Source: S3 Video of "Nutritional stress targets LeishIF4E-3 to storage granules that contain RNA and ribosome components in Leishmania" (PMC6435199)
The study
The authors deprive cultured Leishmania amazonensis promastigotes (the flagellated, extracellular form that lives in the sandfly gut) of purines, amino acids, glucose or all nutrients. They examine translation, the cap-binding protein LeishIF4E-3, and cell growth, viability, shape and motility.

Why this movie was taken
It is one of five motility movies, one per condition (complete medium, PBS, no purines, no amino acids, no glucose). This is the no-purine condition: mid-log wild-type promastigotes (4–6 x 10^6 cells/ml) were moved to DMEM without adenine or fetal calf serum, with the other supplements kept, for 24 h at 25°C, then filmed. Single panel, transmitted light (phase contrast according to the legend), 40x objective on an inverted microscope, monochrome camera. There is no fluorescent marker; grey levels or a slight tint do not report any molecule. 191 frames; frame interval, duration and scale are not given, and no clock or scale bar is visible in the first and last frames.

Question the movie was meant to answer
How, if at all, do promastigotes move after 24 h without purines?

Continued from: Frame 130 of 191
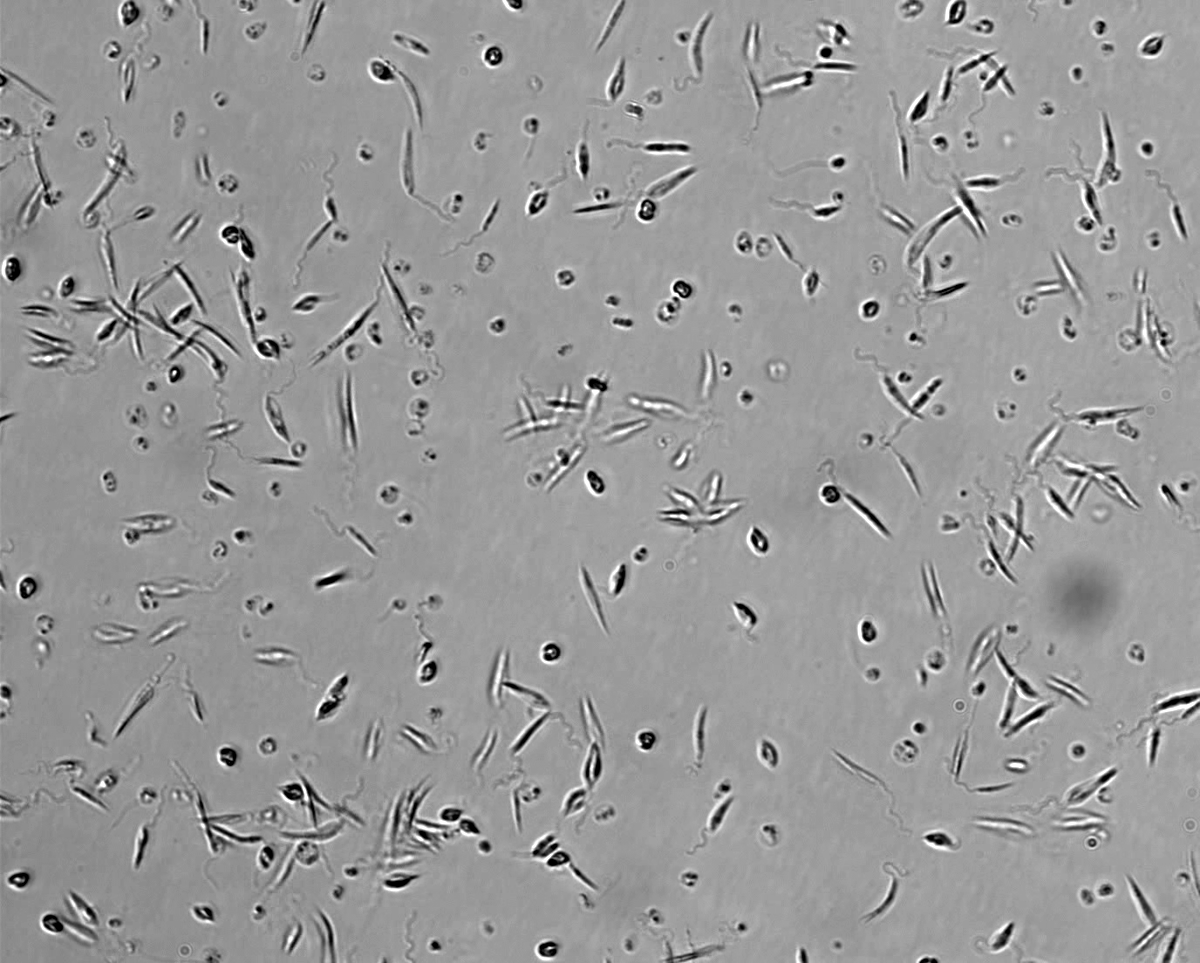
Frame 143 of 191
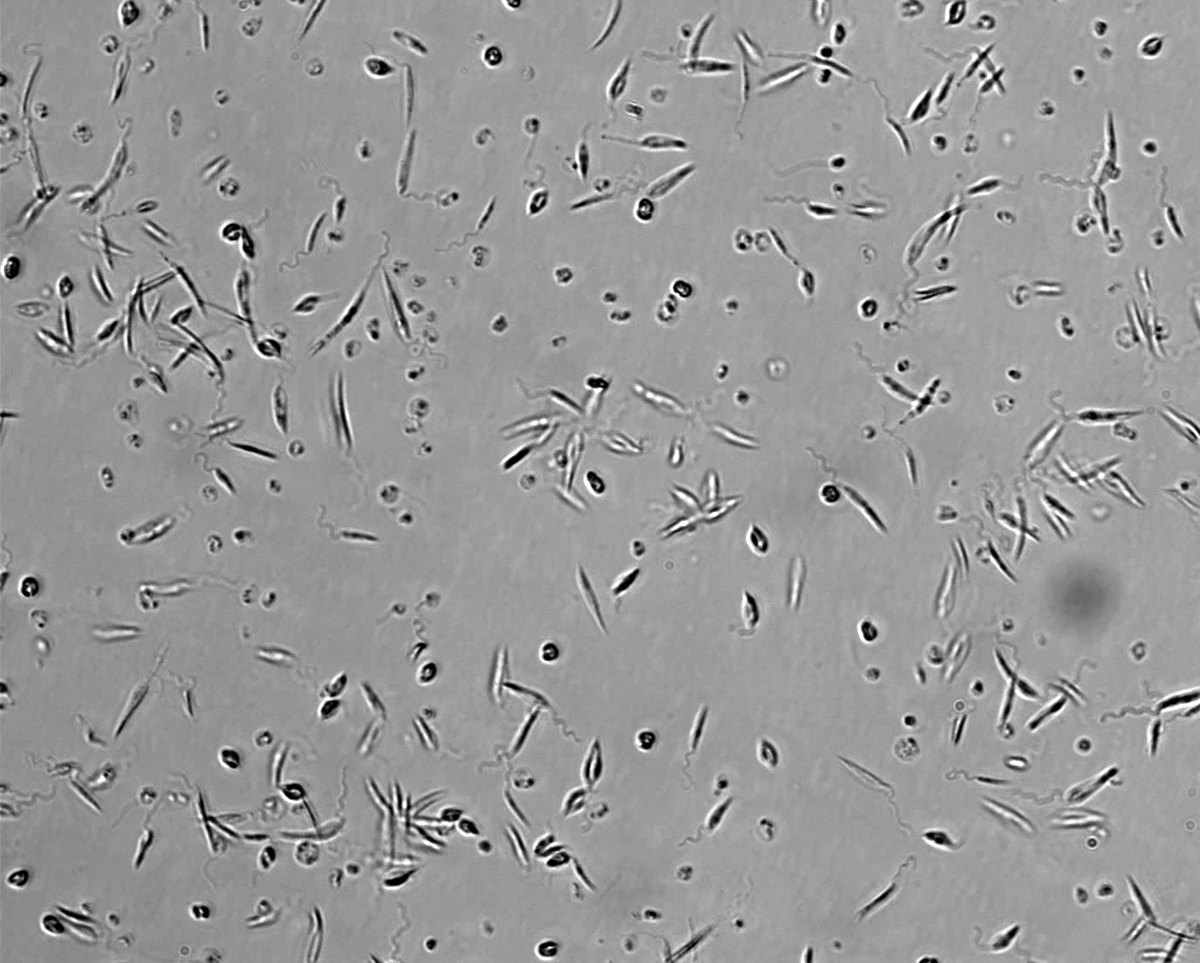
Purine-starved promastigotes still sustain long runs, now past restrained neighbours and into groups. The dark spindle with the leading flagellum continues, sweeps past the tip of a long-flagellated cell and covers about five more body lengths at an even pace, about two fifths of a body length per frame, reaching the crowded chain left of the fan without visibly slowing. The cell it passes stays behind, bending its flagellum and pivoting toward horizontal, so working dynein again gives travel in one cell and only rotation in another.

The spindle at the long, curved cell most likely swims on as well, arcing about six body lengths across open medium, so that crossing did not hold it. A second slender cell leaves its pale partner, passes another pale cell and most likely ends almost end-to-end with an upright one, about five body lengths away. It darkens on the way, probably by changing depth. A pale spindle also swims three to four body lengths obliquely into open medium, its origin hidden beside other cells. These differing headings again argue against flow. The fan still holds together.

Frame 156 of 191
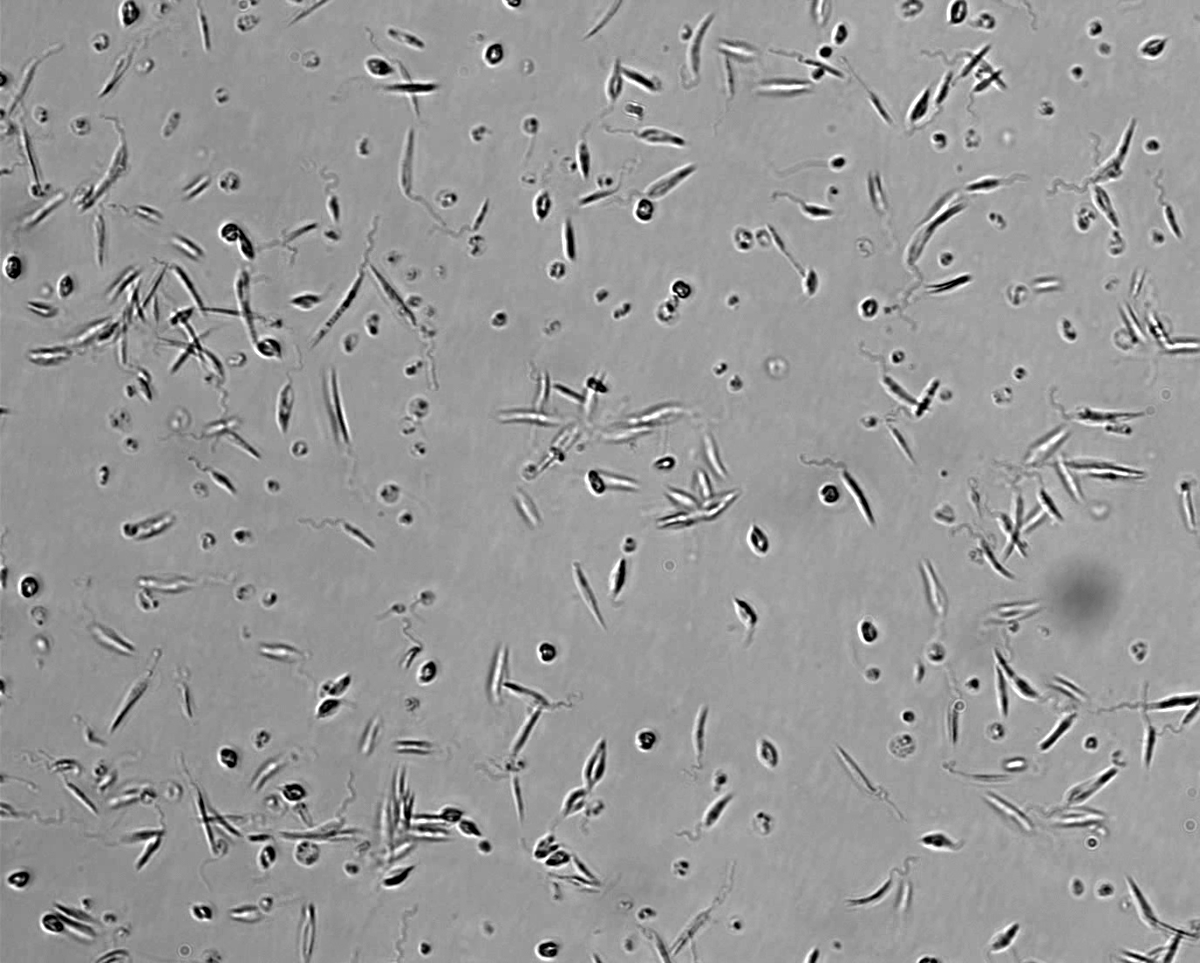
Purine-starved promastigotes can cross a crowd and keep running. The dark spindle that had just reached the crowded chain left of the fan passes through that group without pausing and swims about five body lengths into open medium at a nearly constant pace, turning upright. Its wavy flagellum extends ahead of it through much of the run. It can be followed through the crossing, so neither adhesion nor crowding there was strong enough to stop dynein-driven swimming.

A second spindle most likely leaves an upright neighbour and covers five to six body lengths, nearly straight and steady, to overlap a slender upright cell beside a stout one. The partner it left swings upright but stays behind, again suggesting a weak contact.

Elsewhere, a long-flagellated cell rocks in place, then swings toward horizontal late, its flagellum reaching a dark neighbour, so its axoneme still bends with little travel. Cells in the crowded chain realign, while the fan stays joined.

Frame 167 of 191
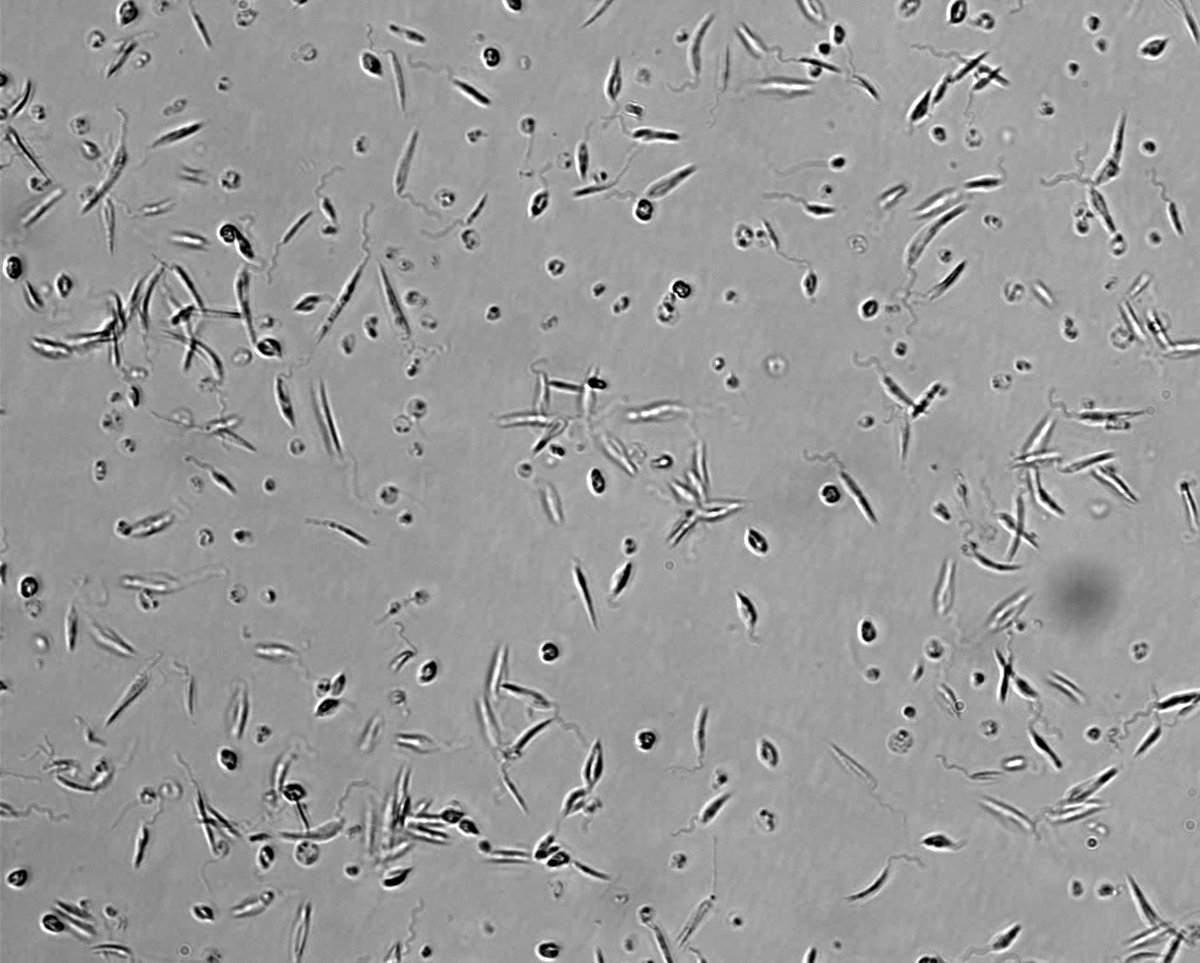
Purine-starved promastigotes still launch long, self-steered runs. A dark spindle leaves its crossing with a tall pale cell and swims four to five body lengths into open medium, flagellum ahead, at a nearly even pace that eases only near the end. An upright spindle swims past a round flagellated neighbour, then arcs through roughly a quarter turn for about four body lengths, its flagellum also leading. Late in the movie, then, some axonemes still receive enough ATP for continuous propulsion.

A pale cell most likely leaves a dark round one, crosses a resident cell, curves downward and runs steadily to lie alongside an upright cell. The round partner stays put, so this contact too was weak, and the three diverging headings exclude common flow.

Meanwhile, a slender cell with a long flagellum swings upright and back while its flagellum coils, with little net travel. Tethering or an unproductive waveform could explain that better than a dead motor. The fan's arms splay but remain joined.

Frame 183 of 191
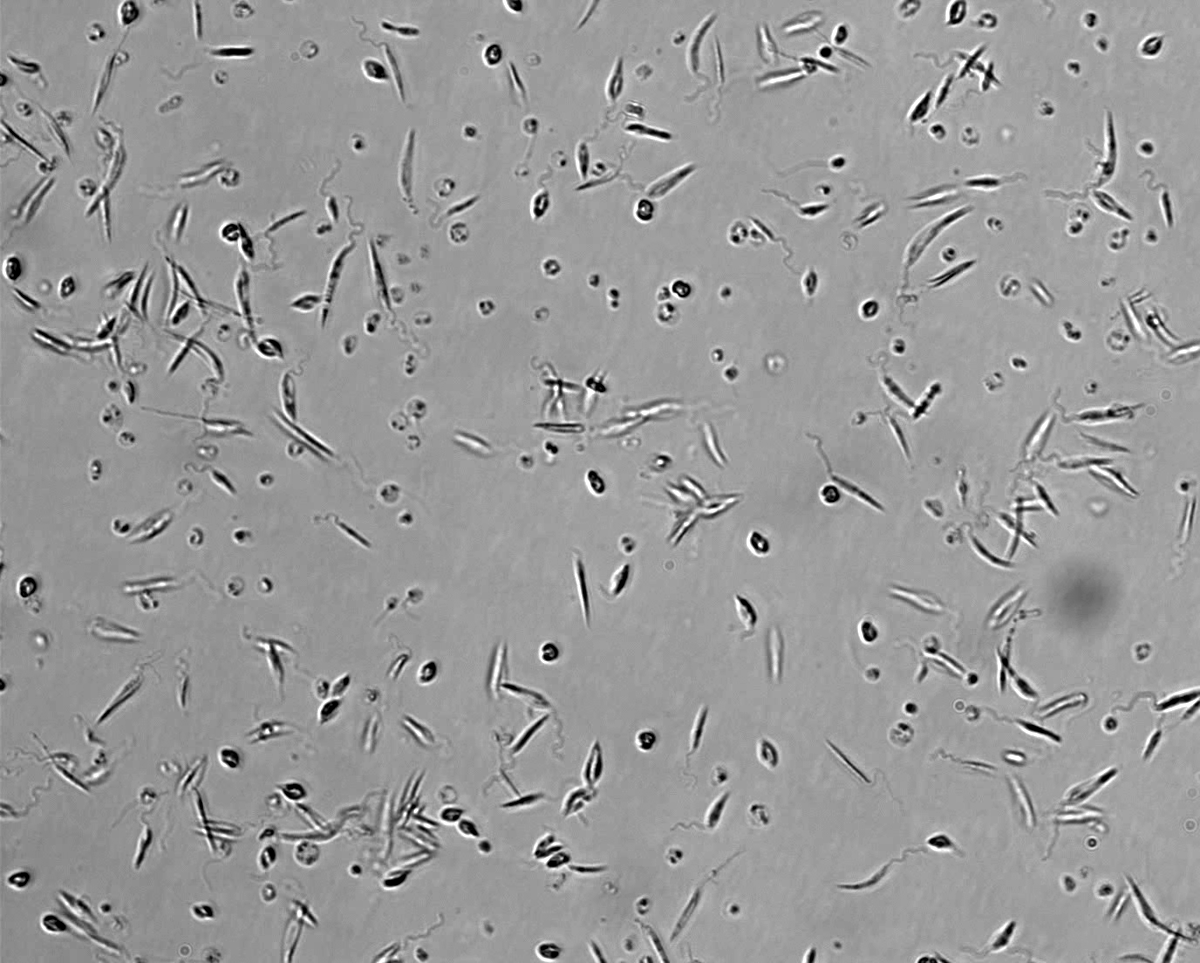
Purine-starved promastigotes still combine travel with tethered beating. Just below the crowded chain left of the fan, the narrow form with paired edges sweeps from upright to nearly horizontal, then partly back. Its flagellated end stays almost fixed while the opposite end swings through a wide arc, so the flagellum or the body end beside it is probably attached, and beating becomes rotation. Beside it, a pale cell's long flagellum alternately bunches into loops and extends almost straight while its body stays put. Its axoneme is therefore powered but gives little net thrust.

Lower down, an upright spindle swims off flagellum first, slows while sliding along a pale flagellated cell, then speeds up and curves through about half a turn to cross another pale cell, covering about six body lengths. Both residents stay in place, so flow is unlikely. The pale swimmer that had come alongside an upright cell does not stop there either: it sweeps beneath the neighbouring cells and up through a wide U of roughly eight to nine body lengths.

Cells of the crowded chain left of the fan rearrange. A pale cell that already lay apart below it rotates and shifts away from the group.

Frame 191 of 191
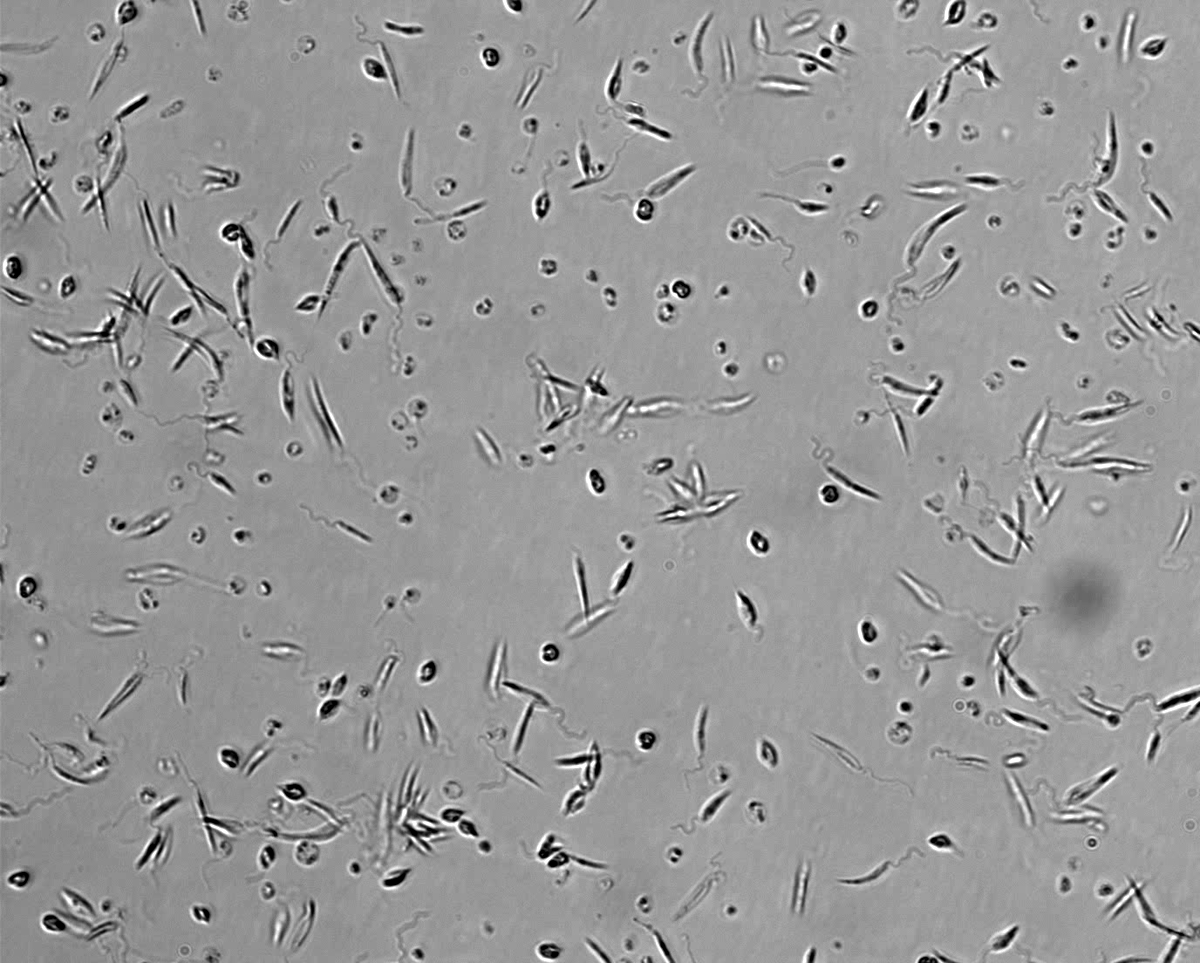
Purine-starved promastigotes end the movie still swimming, steering and meeting neighbours. The spindle that had curved through half a turn leaves the pale cell it crossed, follows a smooth arc past a dark round cell and covers about four body lengths into the crowded lower group. The pale cell stays behind. Farther right, the pale swimmer that made the wide U crosses a stout cell, turns sharply and travels about four body lengths to form a V with a slender upright cell. Another spindle, flagellum extended ahead, runs into the cells near the far edge of the field.

The narrow form with paired edges swings back upright late, again pivoting near its flagellated end. This supports tethering, and still shows no division. The fan's arms shift but remain joined.

After 24 h without purines, dynein evidently still has enough ATP for directed swimming in part of the population, probably through nucleotide recharging from remaining fuels. Whether speed or the motile fraction has fallen requires calibrated tracking and comparison with the complete-medium movie.

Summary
*Leishmania* promastigotes swim when ATP-driven dynein bends the flagellar axoneme; a symmetric tip-to-base beat pulls the cell flagellum first, and an asymmetric base-to-tip beat rotates it (PMC7595685). Leishmania must salvage purines, so 24 h without them threatens nucleotide supply, though existing adenine nucleotides can probably be recharged from the remaining fuels.

The movie has no clock, so times are frame numbers. Flagella changed waveform by frame 2. Flagellum-first travel was visible from the first frames, and runs of about five to six body lengths, straight and arcing, by frame 17. Single swimmers can be followed far longer: one spindle covered about 26 body lengths from frame 1 until it reached the field edge near frame 83, another about 25 between frames 66 and 130, and a third about 20 between frames 109 and 167, each at roughly 0.3 to 0.4 body lengths per frame. Much of the travel therefore comes from a few persistent swimmers that pass neighbours and cross crowds. Headings showed no common direction and most round cells hardly shifted, arguing against flow. The small fan stayed joined while its arms swung. Several long-flagellated cells beat in place. Typical pace was similar in the first and last thirds, and I saw no completed division.

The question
The movie answers this partly. It clearly shows that some promastigotes swim after 24 h without purines: they run, steer and leave contacts, flagellum first where polarity is visible (frames 1–17, 51, 94, 143–156, 167 and 191). Others beat or pivot with little travel (frames 34, 120 and 183), and many rounded cells stay almost still. Motility therefore persists but is uneven; only a minority of bodies are running at any moment.

The movie alone cannot show whether starvation reduced speed or the motile fraction. It lacks a time and length scale, and the unevenness could reflect adhesion, cell death or pre-existing differences. The complete-medium companion also shows few free swimmers and many more cells held in rosettes, so clustering and uneven motility are not specific to starvation; in PBS, a sampled stretch of 17 frames showed no runs. Calibrated tracking of all conditions is needed. The movie does not measure ATP. In *L. donovani*, 12–24 h of purine starvation raised proteins of flagellar motility and structure while translation fell (PMC3937319), which would fit retained swimming.

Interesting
1. Beating is often uncoupled from travel. Long-flagellated cells loop and straighten their flagella while their bodies stay put (frames 120–183). Tethering or an unproductive waveform could explain this. The observation is firm, the cause uncertain. High-speed imaging of wave direction on non-adhesive glass would separate them.

2. Contacts differ in strength. Swimmers cross many neighbours with at most a brief slowing, often perhaps at another depth, yet the small fan's arms swing about a shared point throughout. This could be hinge-like end adhesion, as in rosettes. I am fairly confident of the persistence, but crowding obscures individual arms. Labelling the flagella and comparing cluster lifetimes in fed and starved cultures would test it.

3. A narrow form with paired edges pivots near its flagellated end to the close of the movie. Single swimmers take on the same look when they change depth (frames 80–82), so it is most likely one tethered, slightly out-of-focus cell; two adherent cells or a stalled division are less likely but not excluded. Refocusing, DNA staining and flagellar counts would decide.

4. The persistent swimmers may be a distinct state. In *L. amazonensis*, an adenosine-receptor antagonist that also interferes with adenosine uptake promotes highly motile metacyclic forms (PMC3458635). Whether these runners are differentiating is a guess; stage markers would test it.

